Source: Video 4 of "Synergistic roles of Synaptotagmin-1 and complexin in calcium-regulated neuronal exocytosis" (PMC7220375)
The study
The authors rebuild synaptic vesicle release from purified proteins, without cells. Small artificial vesicles carrying the vesicle SNARE VAMP2, with or without synaptotagmin-1, are added to a flat lipid bilayer containing the partner t-SNAREs (Syntaxin1 and SNAP25). The bilayer spans 5 µm holes in a silicon chip. They test how synaptotagmin-1 and complexin, alone or together, affect individual vesicles, with and without calcium.

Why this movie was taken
It is the complexin-alone condition. The vesicles carry VAMP2 but no synaptotagmin-1, and 2 µM soluble complexin is present; this condition belongs to the tests made without added calcium. Red is ATTO647N-PE, a fluorescent lipid in the vesicle membrane, used to track each vesicle; it can spread into the bilayer if the membranes merge. The white circle marks one hole with its 5 µm suspended bilayer. Single panel, confocal microscope, about 7 frames per second; no clock or scale bar is visible in the two frames available.

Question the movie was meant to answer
How does a VAMP2 vesicle behave at the t-SNARE bilayer when complexin is the only regulatory protein present?

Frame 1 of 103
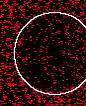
Neurotransmitter release is reduced here to its membrane machinery: vesicles carrying VAMP2, and a suspended bilayer carrying Syntaxin1 and SNAP25. When a vesicle touches down, VAMP2 should zipper with the t-SNAREs from the membrane-distal end toward the membranes, holding the vesicle and then pulling the two bilayers together until they merge. Complexin, soluble and unlabelled, binds partly or fully assembled SNARE complexes; in other work it both hinders completion of zippering and supports triggered release. With no synaptotagmin-1 or added calcium, the experiment asks whether complexin alone can hold a vesicle short of fusion. ATTO647N-PE distinguishes the outcomes: a compact spot that wanders is a vesicle still mobile on the bilayer, a compact spot that stays put is one held in place, and a spot that spreads and fades suggests its lipid has mixed into the bilayer.

At the start, no vesicle is evident on the suspended bilayer: the ATTO647N-PE signal inside the hole is sparse and near noise, with no persistent-looking spot, so the membrane appears unoccupied and without much vesicle lipid. Stronger signal over the surrounding chip probably comes from labelled lipid or vesicles on the solid support, though scattered background could contribute. SNARE pairing and complexin binding cannot be seen directly. The presence of complexin rests on the label alone, and that label is in doubt: this same image also occurs in the paper's Video 1, whose caption describes VAMP2 vesicles on t-SNAREs and names no complexin.

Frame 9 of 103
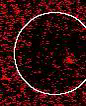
A vesicle has now probably reached the suspended bilayer and is moving over it without having merged. A compact ATTO647N-PE spot stands out in the part of the hole that was empty at the start. A fainter patch came first, nearer the rim. If both are the same vesicle, it moved about 0.75 µm in about 0.14 s, the time between successive images at 7 per second, a step compatible with quick diffusion along a fluid membrane. Its brightening may mean that it settled from solution into the focal plane, though noise at this signal level could contribute.

The labelled lipid is still concentrated in the spot, and the rest of the bilayer is no brighter, so there is no sign of lipid mixing yet. The vesicle is probably held by few or loosely engaged VAMP2–t-SNARE contacts that can drift with the t-SNAREs. Passing close by without binding is also possible, and any complexin contribution is still unresolved.

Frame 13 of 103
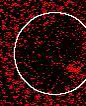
The vesicle is probably still docked but mobile on the suspended bilayer: its ATTO647N-PE signal has shifted about 0.7 µm, toward the rim, in about 0.14 s. A vesicle free in solution would usually travel a micrometre or two and leave the focal plane in that time, so its persistence makes the earlier alternative of a brief pass without binding less likely, though one more image does not exclude it. VAMP2 has probably engaged t-SNAREs, which can drift through the fluid membrane with the vesicle attached.

The signal is now about twice as wide and carries about twice as much light. This does not establish fusion: lipid in bilayers of this type diffuses at about 2 µm² per second (PMC6349546), so released label could spread about a micrometre within one image and dim, whereas here it remains a bright, bounded patch and the distant bilayer stays dark. Movement during the scan, settling into focus or a second vesicle nearby could explain the change, though the very start of lipid mixing cannot be excluded. So far the vesicle has not visibly been immobilised.

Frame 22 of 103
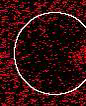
The vesicle first drew back into a bright, compact spot about 0.3 µm from its earlier position, then its labelled lipid may have begun to enter the bilayer. The return to a compact ATTO647N-PE spot argues against the broadening at frame 13 being the start of lipid mixing, and fits a vesicle still carried by SNARE contacts. Only two new images are shown here, 0.14 s apart, but the copy of this recording in the paper's Video 1 has three more between the broad and compact views, so about 0.4 s is probably missing and the small shift cannot be read as a pause.

The signal has now moved abruptly by nearly a micrometre toward the rim and become wider, patchier and dimmer, within one image. If the vesicle jumped before merging, fully zippered VAMP2–t-SNARE complexes could have opened a path for its lipid, meaning the vesicle was no longer held short of fusion. But the old site is dark, so lipid did not simply spread from there, and the field's edge cuts off the patch. Fast movement during the scan, defocus or a second vesicle could look similar. Fusion is a serious possibility; continued fading without a compact spot would support it.

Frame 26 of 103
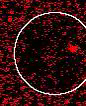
The vesicle has probably not fused; it is still mobile on the suspended bilayer. Its ATTO647N-PE signal is again bright and compact, 0.7 to 1 µm away and farther from the rim, one image or about 0.14 s later. Lipid dispersed in a fluid bilayer would not gather back into one spot, so the possible lipid mixing raised at frame 22 was more likely a vesicle moving quickly or out of focus. A vesicle that fused and was replaced by another remains possible, and a small signal near the rim could be a second vesicle, but the bilayer around the spot is no brighter.

The vesicle has now reversed direction, which fits a diffusive walk. The VAMP2–t-SNARE contacts probably tether it while drifting with the membrane. Whether complexin is delaying fusion or these contacts simply have not finished zippering cannot be told from the label, but nothing is fixing the vesicle in place.

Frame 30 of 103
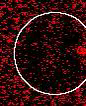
The vesicle is still unfused and has wandered back toward the rim, by at least about 0.6 µm in about 0.14 s, leaving its former site dark. Its ATTO647N-PE signal remains concentrated and the neighbouring bilayer is no brighter, so there is no sign of lipid mixing. The field's edge cuts off the spot, so its full width, brightness and displacement cannot be judged.

Having gone out, back and out again, the vesicle looks like a random walker rather than one drawn steadily to the rim. Such steps suggest a diffusion coefficient of roughly 0.5 to 1 µm² per second, far slower than a vesicle free in water and a few times slower than the roughly 2 µm² per second of lipids in this kind of bilayer (PMC6349546). That probably reflects a small number of VAMP2–t-SNARE tethers dragging their transmembrane anchors through the membrane. If complexin is bound to these SNAREs, it has not locked the vesicle in place.

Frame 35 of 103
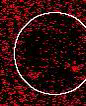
The vesicle is still mobile and probably unfused. Its ATTO647N-PE signal has left the previous site and reappeared about 1.2 µm away in about 0.14 s, travelling around the hole at a similar distance from its centre. This weakens the idea of a steady drift toward the rim and supports a random walk on the fluid membrane. The step is long: alone it would imply about 2 µm²/s, so it is either an uncommon excursion of a vesicle diffusing at 0.5 to 1 µm²/s or a moment of looser VAMP2–t-SNARE tethering. Replacement by another vesicle is also possible.

The spot is smaller, with weak fragments around it, but it keeps a bright core and the surrounding bilayer has not brightened, so movement or defocus is likelier than lipid mixing. A more diffuse patch across the hole carries nearly as much signal over its area as the main spot does in this image, and is probably a second vesicle touching or passing the membrane. Nothing yet shows the vesicle being clamped in place.

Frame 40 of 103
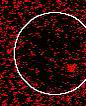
The vesicle is still unfused and, between these two time points, has barely moved: its ATTO647N-PE signal lies only about 0.25 µm from its last position, 0.14 s earlier. The spot is again bright and solid and the bilayer around it remains dark, so the weak fragments at frame 35 were probably motion or defocus rather than escaping lipid.

At 0.5 to 1 µm²/s, the typical displacement in one image would be 0.5 to 0.75 µm. A random walker ends up this close to its start fairly often, so one short step does not show arrest. More VAMP2–t-SNARE contacts, or more complete ones, could also have slowed it for now. Complexin, if present, might contribute, but the vesicle would have to stay put over many images to call this immobilisation; the paper's example with both synaptotagmin-1 and complexin holds its position for over 10 s.

The patch across the hole has gone within one image without leaving a compact spot, so if it was a vesicle it touched or passed without docking stably.

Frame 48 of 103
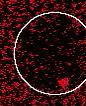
The vesicle was not arrested: it has resumed drifting over the suspended bilayer, still unfused. Its ATTO647N-PE signal moved about 1 µm in about 0.3 s, in two successive shifts of about 0.5 and 0.6 µm, and now lies nearer the rim. The small step before frame 40 was therefore a chance short excursion or a brief slowing, not lasting immobilisation. These steps alone suggest about 0.5 µm²/s, within the scatter expected of a random walker. Both point roughly the same way, but two steps cannot establish directed motion.

The signal widened a little partway through, then stayed compact and bright with no halo in the bilayer, so movement during the scan is likelier than lipid mixing. If this is one vesicle throughout, it has stayed unfused for at least 1.3 s since it was first seen clearly, or about 1.7 s if the images missing after frame 13 are counted. That is not long: in the same kind of assay, vesicles with VAMP2 alone fuse with a half-time of about 1 s (PMC6349546). Its VAMP2–t-SNARE tethers probably remain incompletely zippered, and nothing here requires complexin to be delaying them.

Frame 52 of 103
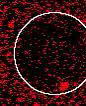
The vesicle is still unfused and has barely moved, ending about 0.2 µm closer to the rim after some 0.14 s. Its ATTO647N-PE signal is compact and at least as bright as before, with no halo in the bilayer, so its labelled lipid still appears to be confined to its own membrane.

At about 0.5 µm²/s, a displacement of roughly 0.5 µm would be typical, but a random walker makes a step this short fairly often. This pause is therefore no stronger evidence of arrest than the one at frame 40, which ended in renewed drift. The vesicle now lies within about 0.5 µm of the rim, where contact with the membrane edge might slow it independently of complexin; in this assay some vesicles do bind at the edge of holes and stay immobile (PMC6349546). If it moves away again, its VAMP2–t-SNARE tethers are still mobile; if it stays, edge trapping must be considered alongside tighter SNARE engagement.

A compact signal over the chip may be another vesicle on the solid support, but it is hard to separate from the background there.

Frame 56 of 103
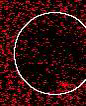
The vesicle has stayed near the rim, probably still docked, but its label is now weaker and full confinement of its lipid is less certain. The ATTO647N-PE core moved no more than about 0.1 µm in roughly 0.14 s, following the 0.2 µm step before it. Two such short steps in a row are uncommon at 0.5 to 0.8 µm²/s, so the vesicle has perhaps slowed. The membrane edge or additional VAMP2–t-SNARE contacts could each do this, and about 0.3 s is far too brief to credit a complexin clamp.

The core is smaller and dimmer, with weak signal beside it. Full fusion would have spread much of the label over about a micrometre within this interval, so a surviving compact core argues against it. Hemifusion, releasing only outer-leaflet lipid, could leave a dimmer spot, but defocus is at least as likely, since earlier dimming reversed. Recovery would weigh against lipid loss.

The compact signal noted over the chip has disappeared, so it was not a stably bound vesicle.

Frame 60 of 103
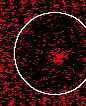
The vesicle was not trapped at the rim: if this is the same one, it has broken away and crossed about 1.8 µm to near the centre of the suspended bilayer within one image, about 0.14 s. This overturns the slowing suggested at frame 56, so neither the membrane edge nor extra VAMP2–t-SNARE contacts held it durably.

This is the longest step so far, and too long for ordinary drift: at 0.5 to 0.8 µm²/s fewer than about one step in a thousand would reach so far. Brief detachment and rebinding, or loss of the first vesicle and arrival of another, are therefore at least as likely as sliding on its tethers. In either case there is no lasting immobilisation.

The ATTO647N-PE signal is bright and broad, the rim site is dark and the distant bilayer has not brightened. If it is the same vesicle, that recovery weighs against hemifusion and favours defocus for the earlier dimming. The total light has about doubled and the spot is nearly twice as wide as before. Movement during the scan could do this, as it may have at frame 13. So could the onset of fusion, which in this assay appears as a sudden rise in ATTO647N-PE followed by its spread (PMC9020821); one image cannot tell.

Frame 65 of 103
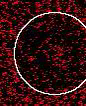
The vesicle has very probably fused with the suspended bilayer. The bright ATTO647N-PE core near the centre is gone in the next image, about 0.14 s later, and is replaced by a weak cloud about 1.5 µm wide at nearly the same site. Individual specks are faint, but together they hold about 60% of the spot's light within a micrometre, several times the variation seen on the empty bilayer. At frame 22 the old site went dark and the signal appeared elsewhere; here the label stays where the vesicle was and spreads outward, as expected if VAMP2–t-SNARE zippering finished and the lipid is diffusing away. Lipid in this kind of bilayer, at about 2 µm²/s (PMC6349546), would spread about 1 µm in this time. The bright, broad spot just before may already have been the opening of fusion.

A vesicle that detached or left focus would have to stay over the same place while its image widened, which is less likely but possible. A small, weak spot about 1.6 µm away looks too faint to be the vesicle after a jump. No compact spot should return and the cloud should fade into the bilayer. If this was one vesicle throughout, it stayed unfused for about 2 s. Vesicles with VAMP2 alone take about 1 to 2 s in this assay, so no delay by complexin needs to be invoked.

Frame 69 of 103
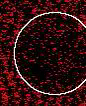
The vesicle's fusion is now well supported, and its lipid appears diluted into the bilayer. In the next image, about 0.14 s later, no compact ATTO647N-PE spot has returned, and the cloud around the last position has dropped to the level of the empty membrane, as predicted for fusion. The weak spot about 1.6 µm away has also faded, so it was probably not the vesicle after a jump.

The order of events, a bright broad spot, then a cloud of about 1.5 µm at the same site, then nothing, follows lipid spreading at roughly 2 µm²/s, which would reach about 1.6 µm in 0.3 s. A small vesicle's lipid shared over the whole hole would be too dilute to see, so the unbrightened bilayer cited earlier was weak evidence against fusion; the surviving compact spot was the real evidence. Detachment into solution would leave the same dark membrane and remains possible, with the cloud at frame 65 weighing against it. If fusion occurred, VAMP2–t-SNARE zippering finished without calcium or synaptotagmin-1, and without being blocked by any complexin present.

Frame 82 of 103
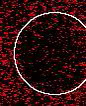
The suspended bilayer remains without a docked vesicle, as expected after fusion. For about another 0.4 s no compact ATTO647N-PE spot persists, and the hole returns to the sparse, near-noise signal seen at the start. A tiny bright point near the rim is much smaller than the vesicle was and disappears, so it is probably noise.

Earlier dimming reversed within an image or two, so this longer absence over several images makes defocus or a quick jump an unlikely explanation. Bleaching also fits poorly, because the vesicle was bright shortly before its signal vanished. Detachment would leave the same dark membrane, so the continued absence confirms the loss but adds little to the case for fusion over release into solution; that case rests on the cloud at frame 65.

If VAMP2–t-SNARE zippering did drive fusion, the vesicle roamed and then fused without calcium. No new vesicle has visibly docked, so this conclusion rests on one probable event.

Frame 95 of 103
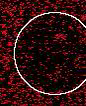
The bilayer still holds no stably docked vesicle. About 1 s after the loss, no compact ATTO647N-PE spot persists in the hole. A faint patch about 1 µm from the hole's centre appears only in the latest image. It is much dimmer than the docked vesicle usually was, so it could be noise or a vesicle passing slightly out of focus. A weak patch just inside the rim came and went in the same way.

This does not separate fusion from detachment: a released vesicle would diffuse several micrometres away in this time and need not return. If fusion occurred, the vesicle's VAMP2 should now lie in the bilayer in fully zippered SNARE complexes, to which complexin could stay bound if present. Nothing in this purified system is described as taking them apart. One vesicle would use few t-SNAREs, so about a second without new docking more likely reflects rare arrivals than an exhausted membrane. Fusion remains the likelier reading, based mainly on the spreading cloud at frame 65.

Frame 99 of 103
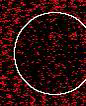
The bilayer still carries no clearly docked vesicle, so little has changed. The faint ATTO647N-PE patch at frame 95 did not become a bright, compact spot. About 0.14 s later its site is near background, and two weak, grainy signals lie roughly 0.6 and 0.8 µm to either side. Either could be a dim vesicle moving out of focus, but both are much weaker than the docked vesicle was and close to the noise, so I would not call this a new arrival.

More than 1 s after the original vesicle was lost, nothing suggests that it remained on the membrane out of focus. Fusion is still the likelier explanation, with detachment not excluded. On that reading, VAMP2–t-SNARE pairing first gave a mobile docked vesicle and then completed zippering without calcium or synaptotagmin-1. Nothing pinned it in place. The wait of about 2 s is what VAMP2 vesicles show in this assay without complexin (PMC9020821, PMC6349546), and since these images also appear as the video captioned without complexin, the movie cannot show what complexin did.

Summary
VAMP2 on the vesicle pairs with Syntaxin1 and SNAP25 in the bilayer. This pairing first tethers the vesicle and, when zippering finishes, can merge the membranes. The bilayer began empty. A compact ATTO647N-PE spot was clear by about 0.3 s (frame 9) and probably marks one docked vesicle, although replacement by another cannot be excluded. Until about 2 s it wandered with pauses, reversals and steps of up to 1.8 µm, consistent with tethers drifting through a fluid membrane at roughly 0.5–0.8 µm²/s, apart from the last step, which is too long for that. Widening and dimming before that step reversed, so they were probably movement or defocus. Near the centre of the hole the spot became bright and broad (frame 60). One image later (frame 65, about 2.1 s) it gave way to a cloud about 1.5 µm wide at the same site, holding about 60% of the light, and by the next image this had thinned to background. That sequence fits fusion and dilution of the vesicle's lipid; detachment is less likely but possible. No clear docking followed to the end at about 3.4 s. Times take the recording's 7 images per second, each repeated about four times in the file. About 0.4 s appears to be missing between frames 13 and 18.

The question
Not answered by this movie alone. The vesicle docked, stayed mobile and very probably fused without calcium after about 2 s; it was not clamped. But every image here, including its background noise, also appears in the paper's Video 1, captioned as VAMP2 vesicles on t-SNAREs with no complexin mentioned, except that three images are left out here. One event has been published under two conditions, and the images cannot show which label is right. If complexin was present, it neither immobilised this vesicle nor prevented fusion. If it was absent, the movie says nothing about complexin. Later work from the same assay does report that complexin on its own is ineffective at clamping SNARE-driven fusion and needs the delay that synaptotagmin-1 supplies (PMC9020821). Vesicles with VAMP2 alone fuse with a half-time of about 1 s (PMC6349546), so a 2 s wait gives no sign of delay. Neither SNARE zippering nor complexin binding is visible.

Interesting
1. The vesicle moved only a few times more slowly than lipids in this kind of bilayer (about 2 µm²/s, PMC6349546), so few tethers probably held it. The paper's vesicle with synaptotagmin-1 and complexin instead stays in place to within about 0.05 µm for over 10 s (Video 3). The contrast is clear for these two vesicles, but it cannot be assigned to one protein. Tracking many vesicles at different VAMP2 densities, with each protein added separately, would test it.

2. The vesicle made its longest step (frames 56–60) just before it was lost. At its earlier mobility such a step is expected less than once in a thousand, so brief detachment and rebinding, or a second vesicle that landed and fused almost at once, are serious alternatives. Confidence in the step is good if it was one vesicle; confidence in its cause is low. Faster imaging with two vesicle labels would separate these.

3. The spread of label is slow enough to catch in one image, which favours lipid mixing over release. It does not show that a pore opened: hemifusion would release part of the lipid. A content dye together with a lipid-dequenching label would separate fusion, hemifusion and detachment.

